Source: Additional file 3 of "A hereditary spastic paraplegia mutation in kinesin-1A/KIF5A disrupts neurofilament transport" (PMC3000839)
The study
The authors use live fluorescence imaging of cultured neonatal mouse cortical neurons to test how a hereditary spastic paraplegia (SPG10) mutation in the motor protein kinesin-1A (KIF5A), N256S, affects neurofilaments in axons.

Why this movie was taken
It is an example of the condition without added motor: a neuron transfected with GFP-NFM only, with no exogenous kinesin-1A. GFP-NFM (GFP fused to neurofilament protein M) incorporates throughout all the neurofilaments, so the grey-scale signal reports neurofilaments. The neurofilament array in these axons is discontinuous; stretches lacking it are called gaps, and the field is centred on one, where single filaments can be resolved. Single panel, widefield epifluorescence, 100x objective, neurons 8 to 12 days in culture. Proximal is left, distal is right. Field width 67 µm (about 0.13 µm per pixel). One-second exposures every 4 s; playback 40:1. Movies were 15 min long, but this file has 181 frames (about 12 min at 4 s), so its exact span is unsure. Focus was occasionally adjusted by hand. No clock or scale bar is visible in the frames shown.

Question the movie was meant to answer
What, if anything, do GFP-labelled neurofilaments do in and around the gap over time, and if they move, in which direction and how?

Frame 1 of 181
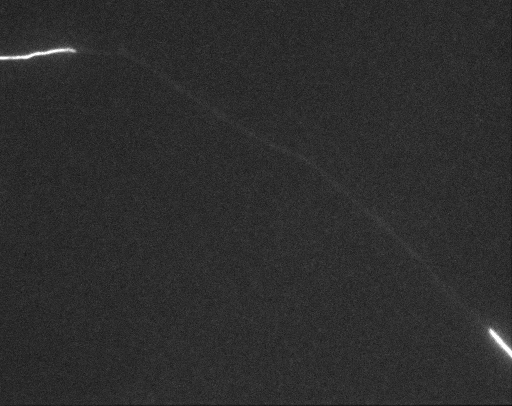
This is a single cortical axon, in which neurofilaments, the space-filling cytoskeletal polymers that set axon calibre, run lengthwise among the microtubules. Here they carry GFP-NFM, so brightness roughly tracks how many filaments lie side by side. Other work shows that neurofilaments are also cargoes: kinesin and dynein move them along microtubules in both directions, in fast bouts separated by pauses, with kinesin-1 taken as the anterograde motor (PMC9410771). This neuron has only its own motors, so it sets the baseline for the mutant kinesin-1A comparison.

At the start, the array is interrupted. A sharp-ended neurofilament strand occupies the proximal axon, and filaments resume at the distal side, leaving a gap of roughly 65 µm. The proximal strand is thin and could be one filament or a few; its rear is out of view, so it need not be the edge of a continuous array. The axon itself is continuous, since a faint thread joins the two ends; that signal is probably unassembled GFP-NFM in the axoplasm, perhaps with a little out-of-focus light. No distinct filament lies within the gap now, so any that enters should stand out, and its origin and heading will show which way it is being carried. Such gaps probably form where the sparse filaments of young axons are spread unevenly. One frame cannot show whether the flanking filaments are paused, nor whether the sharp ends are stable edges or filaments about to depart.

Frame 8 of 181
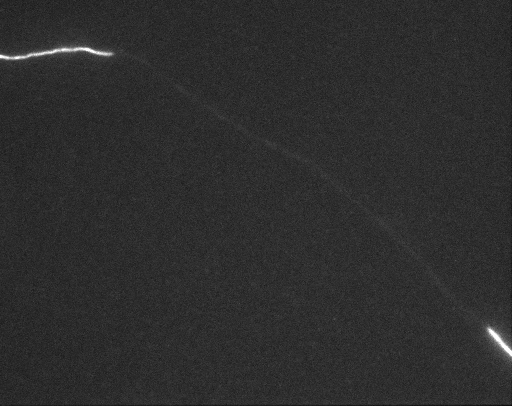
The proximal neurofilament end is the leading tip of moving cargo: it is being carried anterogradely into the gap, probably by the neuron's own kinesin-1 walking along microtubules. The tip advances about 5 µm in roughly 28 s while the distal array's edge stays put, so this is not axon or stage drift. About half the distance comes in the first 4 s, near 0.7 µm/s. The tip then stalls and creeps on in smaller steps, averaging about 0.2 µm/s overall. Such uneven progress suggests motors engaging and releasing, or working against drag or opposing dynein.

Elongation by subunit addition is unlikely at this speed. The strand keeps a sharp front and follows the axon's bend, as a flexible polymer pulled along a track would. It could be one long filament, but its trailing end is out of view, so a small bundle remains possible.

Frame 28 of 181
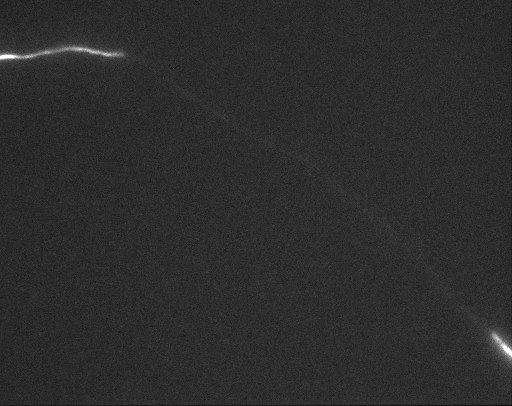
The leading neurofilament has gone from moving to paused. Its tip advances only about 1.2 µm in the first 12 s, roughly 0.1 µm/s, then holds within a fraction of a micrometre for the remaining 68 s or so. The polymer stays extended along the axon and does not slide back, so it is probably held by links to microtubules or other axonal structures, or by balanced opposing motors; the movie cannot separate these from simple lack of engaged motors. A stationary tip after a quick run also argues further against steady elongation by subunit addition.

Behind it, a roughly 2 µm stretch at the proximal edge of view has abruptly become brighter. A second filament is probably arriving alongside the paused one, though a fold in the same filament would also add signal. The distal array stays in place; its edge now looks slightly set back, but defocus there makes true movement uncertain. Nothing has crossed the gap.

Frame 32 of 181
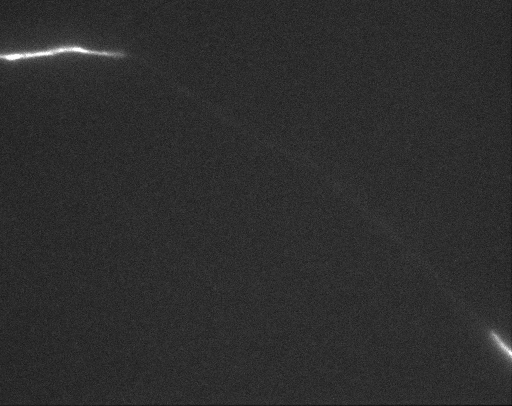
A second neurofilament is now probably being carried anterogradely alongside the paused one, which supports the earlier suggestion of a new arrival. The bright stretch lengthens distally from about 2 to 11 µm into view in 16 s, averaging roughly 0.6 µm/s. It moves unevenly: about 0.8 then 0.5 µm/s, almost no advance for 4 s, then nearly 1 µm/s. These are speeds expected of a fast motor, probably endogenous kinesin-1 on microtubules, with the hesitation reflecting brief detachment or opposition.

The first filament's tip stays put throughout, about 5 µm ahead of the new front. So neighbouring polymers can move independently in the same stretch of axon, and the pause is not a general block on transport there. A folding filament whose rear portion is pulled forward over its own front remains possible, since the proximal ends are out of view.

A brighter spot near the proximal edge could be local overlap, a kink or another filament entering. The distal array has not moved.

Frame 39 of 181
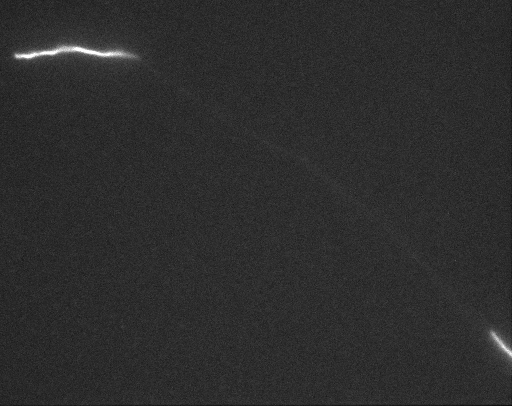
The neurofilament assembly has left the proximal edge of view and now lies wholly inside the gap, as a structure about 16 µm long. It is an isolated cargo passing through sparsely filled axon. Most of its length carries about twice the signal of the original strand, as expected of two filaments lying side by side.

The bright front first catches up with the paused tip, covering the last 4–5 µm in about 20–24 s, slower than before. The trailing end meanwhile enters view, advances about 1.6 µm and stops. The leading tip restarts only in the last 4 s, moving about 1.6 µm distally, near 0.4 µm/s, as a thinner strand with roughly one filament's signal.

This favours a second filament overtaking a stationary one. In a single filament being folded into a hairpin, the bend should follow at about half the speed of the advancing tip, yet the trailing end stays still as the tip moves on. One interval is a short test, so folding is not excluded. The proximal few micrometres are the brightest part, so the paused filament's rear may itself have been dragged forward and folded back. Endogenous kinesin-1 probably supplies the pull. The distal array holds still.

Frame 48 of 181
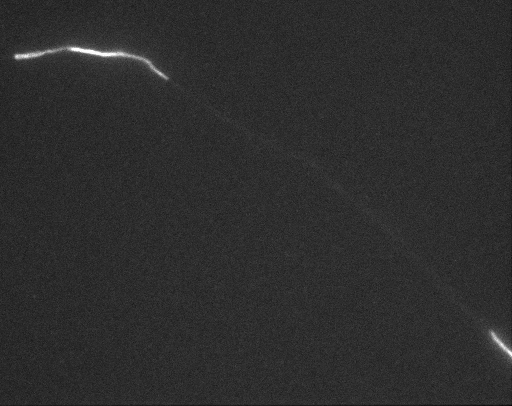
Two neurofilaments now appear to be separating, one paused and one carried anterogradely deeper into the gap. After the leading tip nearly stalls for about 12 s, it advances roughly 4.5 µm over the next 24 s. It starts at 0.1–0.2 µm/s and reaches about 0.3 µm/s at the end, slower than the earlier bouts, so the motors are probably engaging intermittently or pulling against drag.

The proximal end stays fixed throughout, while the axon just ahead of it dims as a brighter overlap region withdraws distally. In the last 12 s the rear of that region shifts about as far as the tip, near 3 µm, as expected of a single filament about 14 µm long sliding past a stationary one. This further disfavours a hairpin, whose bend should have been drawn forward. The proximal few micrometres remain brighter than the dimmed stretch ahead, so the parked filament's rear is probably folded back on itself, or lies beside a short companion.

The moving filament bends along the axon's path, and the distal array holds still.

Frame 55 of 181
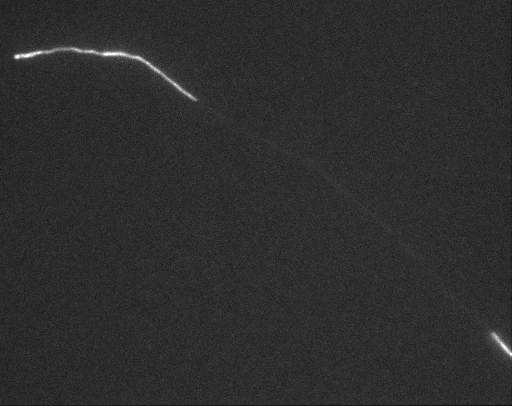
The two filaments are sliding apart: one stays parked while the other is hauled anterogradely, probably by endogenous kinesin-1. After a roughly 8 s pause, the leading tip moves about 4 µm over the next 12 s, near 0.3 µm/s, holds for 4 s, then advances a little more.

The bright overlap shortens from about 7 to 3 µm. Its rear follows the tip almost one for one, about 4.6 µm, while its distal limit and the proximal end of the parked filament stay fixed. The moving polymer thus keeps a constant length of about 14 µm, as transport predicts and net elongation does not. In a single pulled-out fold, the rear bend should travel only half as far as the tip, so two filaments are now clearly favoured.

The advancing portion lies straighter, perhaps because it is pulled from near its front, whereas the parked filament looks slightly wavy. The remaining overlap shows they have not fully parted. The distal array is unchanged.

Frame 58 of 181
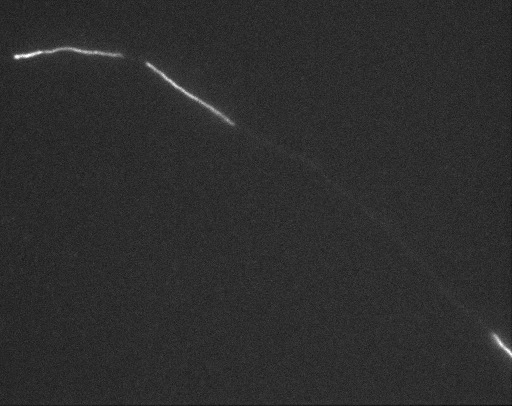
The two neurofilaments have now parted completely. One remains parked while the other runs on alone into the gap, which confirms that they are separate polymers at this point. The moving filament crawls at about 0.2 µm/s for 4 s while still overlapping its neighbour by about 2 µm. It then roughly triples its pace to about 0.6 µm/s, clearing that overlap and opening a space of about 0.7 µm and then 3 µm behind it. Falling drag as the overlap shrinks may have helped, but the filaments still overlapped at the start of the faster step, so fresh engagement of endogenous kinesin-1 is at least as likely.

Its rear end keeps pace with its tip and its length stays near 14 µm, so the whole polymer is being transported anterogradely. The parked filament neither recoils nor is towed along, which argues against a taut strand snapping, and its distal end lies where the first tip came to rest. It spans about 14.5 µm, but its proximal 3–4 µm carries nearly twice the signal of the rest. If that is a fold, its full length is nearer 18 µm; a short companion filament would look similar. The distal array has not moved.

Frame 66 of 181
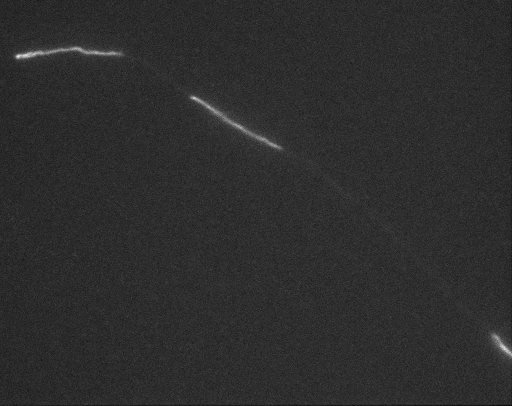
The free neurofilament alternates between pausing and running, with every run anterograde. After parting, it advances about 1 µm in 4 s, then stays within measurement jitter for roughly 16 s. It restarts at about 0.25 µm/s averaged over 8 s, then surges nearly 4 µm in the last 4 s, close to 1 µm/s, its fastest bout yet. The polymer remains about 14 µm long and its two ends move together, so the whole filament is being carried.

A pause with no visible neighbour touching it shows that overlap with another labelled filament is not needed to stall transport. The fastest run comes well after separation, which weakens my suggestion that release from drag caused the earlier speed-up. Motors engaging and disengaging, probably endogenous kinesin-1, fit better, though a local obstacle remains possible.

The parked filament now lies about 10.5 µm behind. Its bend shifts slightly but its ends hold, so it flexes without net transport. The distal array is unchanged.

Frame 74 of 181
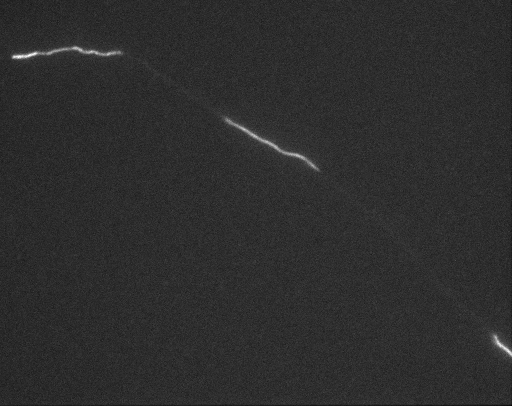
The free neurofilament pauses for at least 20 s, then is carried anterogradely again, another cycle of the stop-and-go transport seen before. Neither end moves beyond jitter during the pause. The whole polymer then advances 5–6 µm within about 8 s, roughly 3 µm of it in the last 4 s, near 0.8 µm/s.

Its leading couple of micrometres follows a bend as it restarts, and the body behind threads through the same place. The faint axon thread already bends there when no filament is present, so the polymer is probably following the axon's own course rather than steering around an obstacle or changing tracks. The filament takes the route of its tip, as expected if motors along it, probably endogenous kinesin-1, draw it along microtubules that curve with the axon.

The parked filament, now about 16 µm behind, is wavier. Its proximal end lies about 0.4 µm further back, too little to call retrograde transport. The distal array holds still, about 31 µm ahead of the moving tip.

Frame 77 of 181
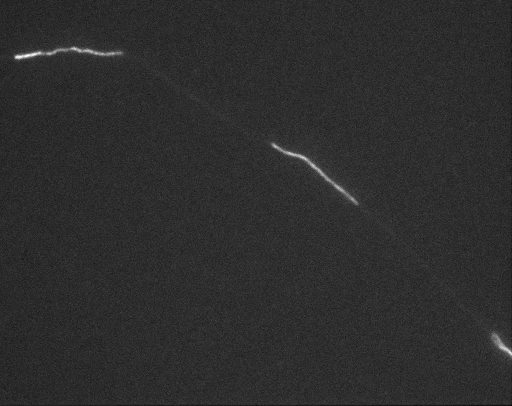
The free neurofilament continues the same anterograde run but is losing speed. Its tip advances nearly 7 µm in 12 s, at roughly 0.7, then 0.6, then 0.4 µm/s, and its rear keeps pace, so the whole 14 µm polymer is still being carried. Slowing by degrees could mean fewer engaged kinesins, rising drag or opposing dynein, or a brief stop within a 4 s interval.

The bend stays at one place while the filament slides through it, passing from near the front to near the rear, and the part beyond it straightens. The filament's curve matches that of the faint axon thread, so the curve belongs to the axon and the microtubules that follow it, not to the filament. The polymer is flexible enough to conform to it while moving.

The parked filament's proximal end returns distally by about 0.4 µm, cancelling its earlier backward shift, so this was probably local fluctuation or flexing. The distal array's edge holds, now about 24 µm ahead of the moving tip.

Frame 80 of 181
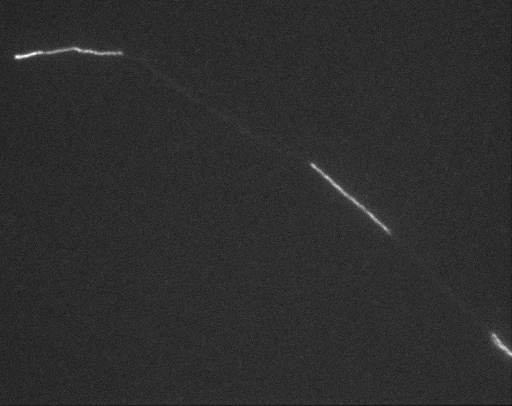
The free neurofilament is still being carried anterogradely, but in a sharp burst between two slower phases. It creeps at about 0.2 µm/s for 4 s, covers roughly 3.6 µm in the next 4 s (near 0.9 µm/s), then drops to 0.3–0.4 µm/s. Both ends advance about 5.7 µm and the length stays near 14 µm, so this is transport of the whole polymer. A gradual loss of drive, one reading of the earlier slowing, does not fit. Switching between engaged and stalled or detached motors, probably kinesin-1, fits better.

During the burst the rear passes the axon's bend, and the filament emerges straight along the straight stretch beyond, again taking the shape of the axon it lies in. Less drag on leaving the bend might have helped, but the filament was fast inside it and slowed again afterwards, so the bend alone does not set its speed.

The parked filament's ends hold, though its waves shift slightly. The distal array also stays put, now about 19 µm ahead of the moving tip.

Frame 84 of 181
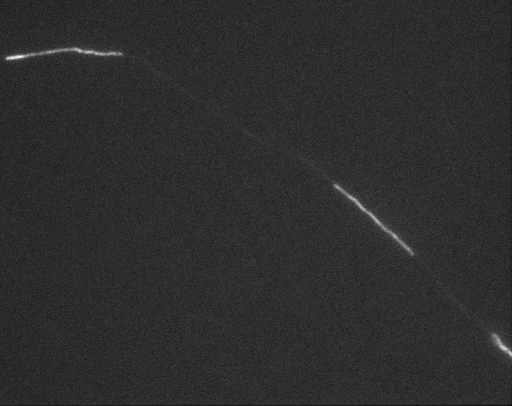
The parked filament's proximal end is partly unfolding toward the cell body while its former neighbour keeps being carried anterogradely. The end holds for 12 s, then extends about 1.1–1.3 µm backward in the last 4 s (at least 0.3 µm/s), while its distal end stays fixed. The distal limit of the bright proximal stretch moves back about twice as far, near 2 µm, so that stretch shortens from about 3.1 to 2.2 µm. A hairpin drawn out at its bend should behave this way, because each micrometre the bend retreats takes up two from the folded arm; a short companion filament sliding back would keep its length. Dynein probably pulls the bend, though elastic springing is possible. In other neurons, folded neurofilaments likewise tend to unfurl when they move (PMC9410771). The shift exceeds earlier fluctuations, but is so far a single step.

The free filament creeps at 0.1–0.2 µm/s for 8 s, jumps 2.3 µm (near 0.6 µm/s), then slows to about 0.2 µm/s. Both ends gain about 4 µm, so the whole 14 µm polymer is still being carried, with motors, probably kinesin-1, again acting intermittently. Its tip is now about 15 µm from the unchanged distal array.

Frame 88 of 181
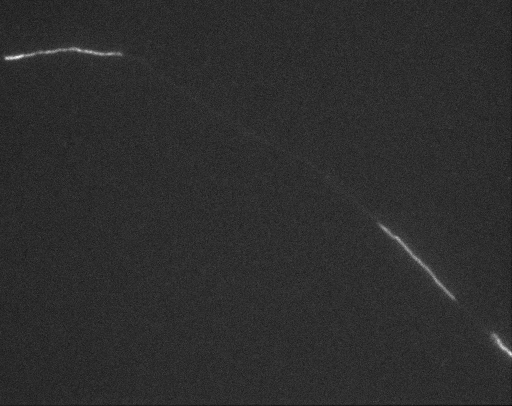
The free neurofilament has begun another sustained anterograde run and is closing on the distal array. It creeps at about 0.15–0.2 µm/s for 4 s, then travels at roughly 0.6 µm/s for the next 12 s. Both ends gain nearly 8 µm while its length stays near 14 µm, so the intact polymer is still being carried, probably by endogenous kinesin-1.

A small kink stays at one place in the axon while the filament slides through it, first near the front and later near the rear. Just before this kink the filament runs about 0.3 µm to one side of the faint axon thread, then rejoins it. Unlike the earlier bend, the kink is therefore not simply the axon's outline, and may mark a particular microtubule track or a local obstacle.

The parked filament's proximal end holds its new position, so the partial unfolding has not continued. A brief pull by dynein followed by a pause would fit, but so would a fold that sprang partly open. The distal array remains still, now about 7 µm ahead of the moving tip.

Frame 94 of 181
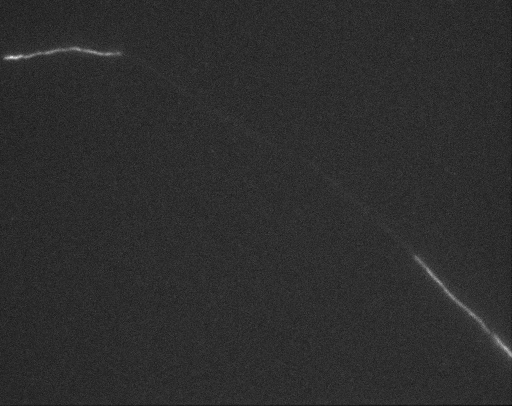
The free neurofilament has now all but crossed the gap, and its tip has reached the proximal edge of the distal array. Endogenous motors, probably kinesin-1, can thus deliver a single polymer across sparsely filled axon to join other filaments.

The previous run slows to about 0.4 µm/s for 4 s. The filament then pauses for about 12 s, creeping no more than about half a micrometre, before moving again at roughly 0.4, then 0.6 µm/s. Both ends gain 6–6.5 µm and the length stays near 14 µm, so the polymer is still carried intact. The pause began while the tip was still about 5 µm short of the array, so contact with those filaments did not cause it.

The rear straightens as it clears the second fixed bend, again placing that bend in the route. A slight dim break still separates tip and array, so overlap is not yet established. The array is not visibly displaced, and the parked filament has not travelled.

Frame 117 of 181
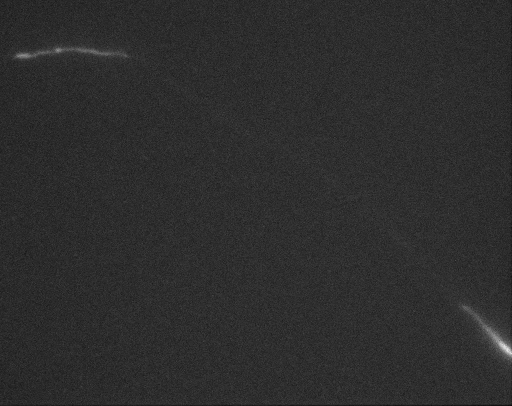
The free neurofilament waits for about 88 s at the array's edge, its longest pause, and then leaps forward. Its rear fluctuates by at most about 1 µm with no net travel. The dim break ahead of the tip closes as the two just overlap, and the polymer becomes wavy, as expected if pulling tension lapses. In the final interval the rear advances about 8 µm, nominally 2 µm/s over 4 s and more than twice any earlier step. That suits an anterograde run on endogenous kinesin-1, although a longer interval between these two frames cannot be excluded. The rear now lies about 5 µm short of the array, and signal deeper in the array rises by more than one filament's worth, so the 14 µm polymer overlaps it with its tip beyond view.

Earlier, part-way through the pause, the array itself gains roughly one filament's signal about 2 µm inside its edge, beyond the reach of the waiting tip. A neurofilament end has probably moved in retrogradely from beyond view, though refolding of an array filament would look similar.

The parked filament shifts 0.6–0.8 µm distally within about 32 s while the axon's bend stays put, so stage drift is unlikely; slow creep or local axon stretch remain possible. Its proximal end draws in further, about 1.5 µm in all, and a tight bright spot forms mid-filament, probably a kink or small loop.

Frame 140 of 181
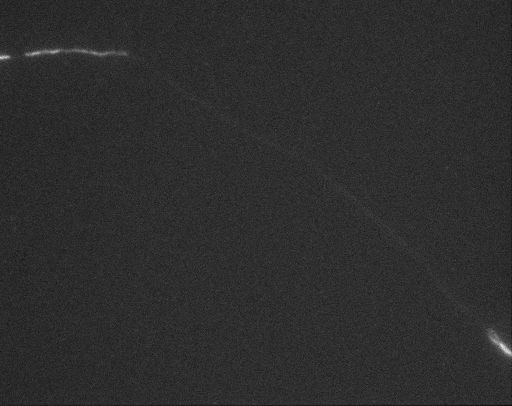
The free neurofilament has now drawn almost entirely into the distal array, but only after a brief reversal. Its rear first shifts about 2.5–3 µm back toward the cell body within 12–16 s while the parked filament stays put, so this is not drift. A short dynein-driven step is possible, but recoil when forward pull lapses would look similar, especially as the polymer is wavy then. Anterograde movement has thus dominated but is no longer exclusive. The rear regains most of that ground, pauses for nearly 30 s, then gains about 5.5 µm within 24 s. It slows at the array's edge, which now looks forked; either the free filament lies beside the array's own polymers there, or those polymers have splayed apart.

The parked filament's proximal end draws in by about 1.2 µm while its distal end holds. Its bright proximal stretch lengthens from under 2 to about 4 µm and the mid-filament bright spot disappears, so the rear is probably folding back again rather than the whole polymer being transported.

Behind it, another bright neurofilament, or small bundle, enters view and advances about 0.8 µm in the last 16 s, so the axon is probably still supplying the gap.

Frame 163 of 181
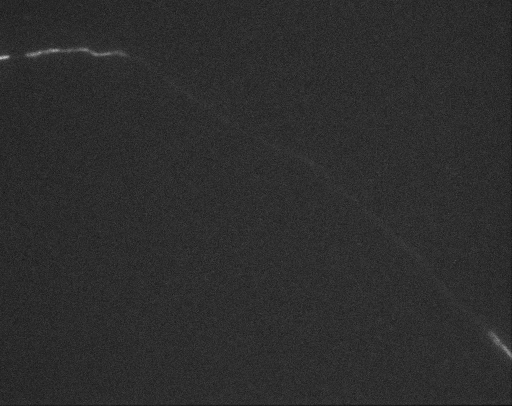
The newly arrived proximal neurofilament, or small bundle, makes a slow return trip, so cargo in this axon can move both ways. Its leading end first slips back slightly, then advances about 2.4 µm over roughly 32–40 s until it meets the parked filament. It stays in contact for about 20 s, then withdraws about 2 µm, reopening the dim break. The parked filament's ends hold throughout, which rules out drift. The reversal averages near 0.1 µm/s, with about 1 µm of it in the last 4 s, still well below the earlier runs. Kinesin and dynein probably alternate or oppose each other here, though slackening and recoil of a filament whose rear is out of view would look similar. My suggestion that this filament was supplying the gap is therefore not borne out so far.

The parked filament develops a sharper kink without net transport.

At the distal array, the extra signal leaves in two steps while the edge holds. About one filament's worth disappears early, and another, whose end hovers 2–3 µm inside the edge, is gone about 16 s before the end. Allowing for bleaching, the array returns to its level before the free filament arrived. That filament has therefore most likely travelled on beyond view, and the polymer that joined it from the distal side has also withdrawn from view.

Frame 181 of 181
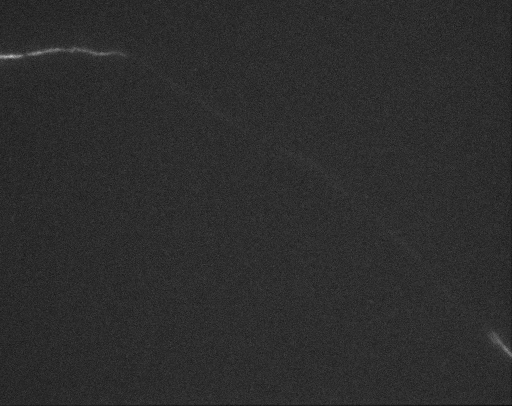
The proximal neurofilament, or small bundle, reverses again and resumes anterograde movement, probably on endogenous kinesin-1, then pauses against the parked filament. Its leading end barely moves for 12 s, gains about 1.2 µm in the next 4 s (near 0.3 µm/s) and a little more after that, and then hovers within a few tenths of a micrometre. The dim break nearly vanishes and faintly returns, so contact is close but overlap is not established. Slow recoil or straightening of a filament whose rear is out of view remains possible.

The parked filament's ends hold while its sharp kink relaxes, so it flexes without net transport. At the distal array one filament's worth of signal briefly reappears from the distal side, for about 16 s, then goes again. Neurofilament ends there thus still shuttle in and out of view. Otherwise the array keeps the level it had before the free filament arrived; its broad, perhaps forked edge now fits its own original filaments lying slightly apart, with some defocus, and gives no sign that the free filament has stayed.

No further polymer crosses the gap. In this axon without added motor, one filament crossed by intermittent, mainly anterograde transport while its former neighbour stayed paused, showing that individual polymers switch states independently.

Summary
Neurofilaments are both structural polymers and cargo, and other work shows kinesin and dynein moving them along microtubules in bouts between pauses (PMC9410771). Here, with endogenous motors only, one filament advanced into the gap within 30 s and then paused. From about 1.8 min, probably a second filament slid alongside and overtook it. They separated by 3.8 min. The parked filament, probably folded at its rear, stayed, flexing, to the end. The free one, about 14 µm long, ran distally at up to about 1 µm/s, paused repeatedly and kept its length, reaching the distal array by 6.2 min. From frame 48 to 94 its tip averaged about 0.3 µm/s. After pausing for about 88 s it leapt 8 µm in one frame interval, slipped back 2.5–3 µm, and had drawn into the array by about 9 min. Array signal returned to its earlier level by about 10.5 min, so it probably travelled on beyond view. Another filament or small bundle then hovered back and forth at the proximal edge, and nothing more crossed by 12 min. Times assume 4 s per frame.

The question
Yes, neurofilaments move, individually and intermittently. One filament crossed the gap anterogradely (frames 48, 74 and 94; separation by frame 58), with pauses before frames 66 and 74 and between 94 and 116. Its constant length and joint movement of both ends show transport, not elongation. Backward shifts occurred in the free filament (frames 117–121) and in the proximal newcomer (156–163), and a filament end probably moved in retrogradely within the distal array around frame 105, but no filament crossed retrogradely. The movie answers direction and manner clearly for this filament. It answers the general question partly: one axon gives no population frequencies, motors are unseen, and ends beyond view and defocus hide early identities and final fate. It cannot test the mutation alone.

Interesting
1. The free filament slid through two bends that stayed fixed in the axon. The first (frames 74–80) matches the faint thread of the empty axon, so it is the axon's own curve; confidence is high. At the second (frames 85–91) the filament ran about 0.3 µm beside that thread, perhaps along a particular microtubule or around an obstacle; confidence is low. Two-colour imaging of microtubules and organelles, or correlative electron microscopy, would test this.

2. The parked filament's rear behaved like a hairpin. Its end moved back about 1.1 µm while its bright stretch retracted about 2 µm (frame 84), and the stretch lengthened again as the end drew in (frames 126–134). With the fold, the filament would be about 18 µm long, against 14 µm for the free one, so severing of one folded filament into equal halves is unlikely. Confidence is moderate. Super-resolution imaging, and acute inhibition of dynein or kinesin, would help.

3. While the free filament waited, the distal array gained about one filament's signal (frame 105), and the free filament later leapt 8 µm between frames 116 and 117, nominally 2 µm/s. Confidence is high that both changes occurred, low for a retrograde arrival and for the leap's speed, because the view ends there and the frames carry no clock. A wider field and faster, time-stamped imaging would settle both.

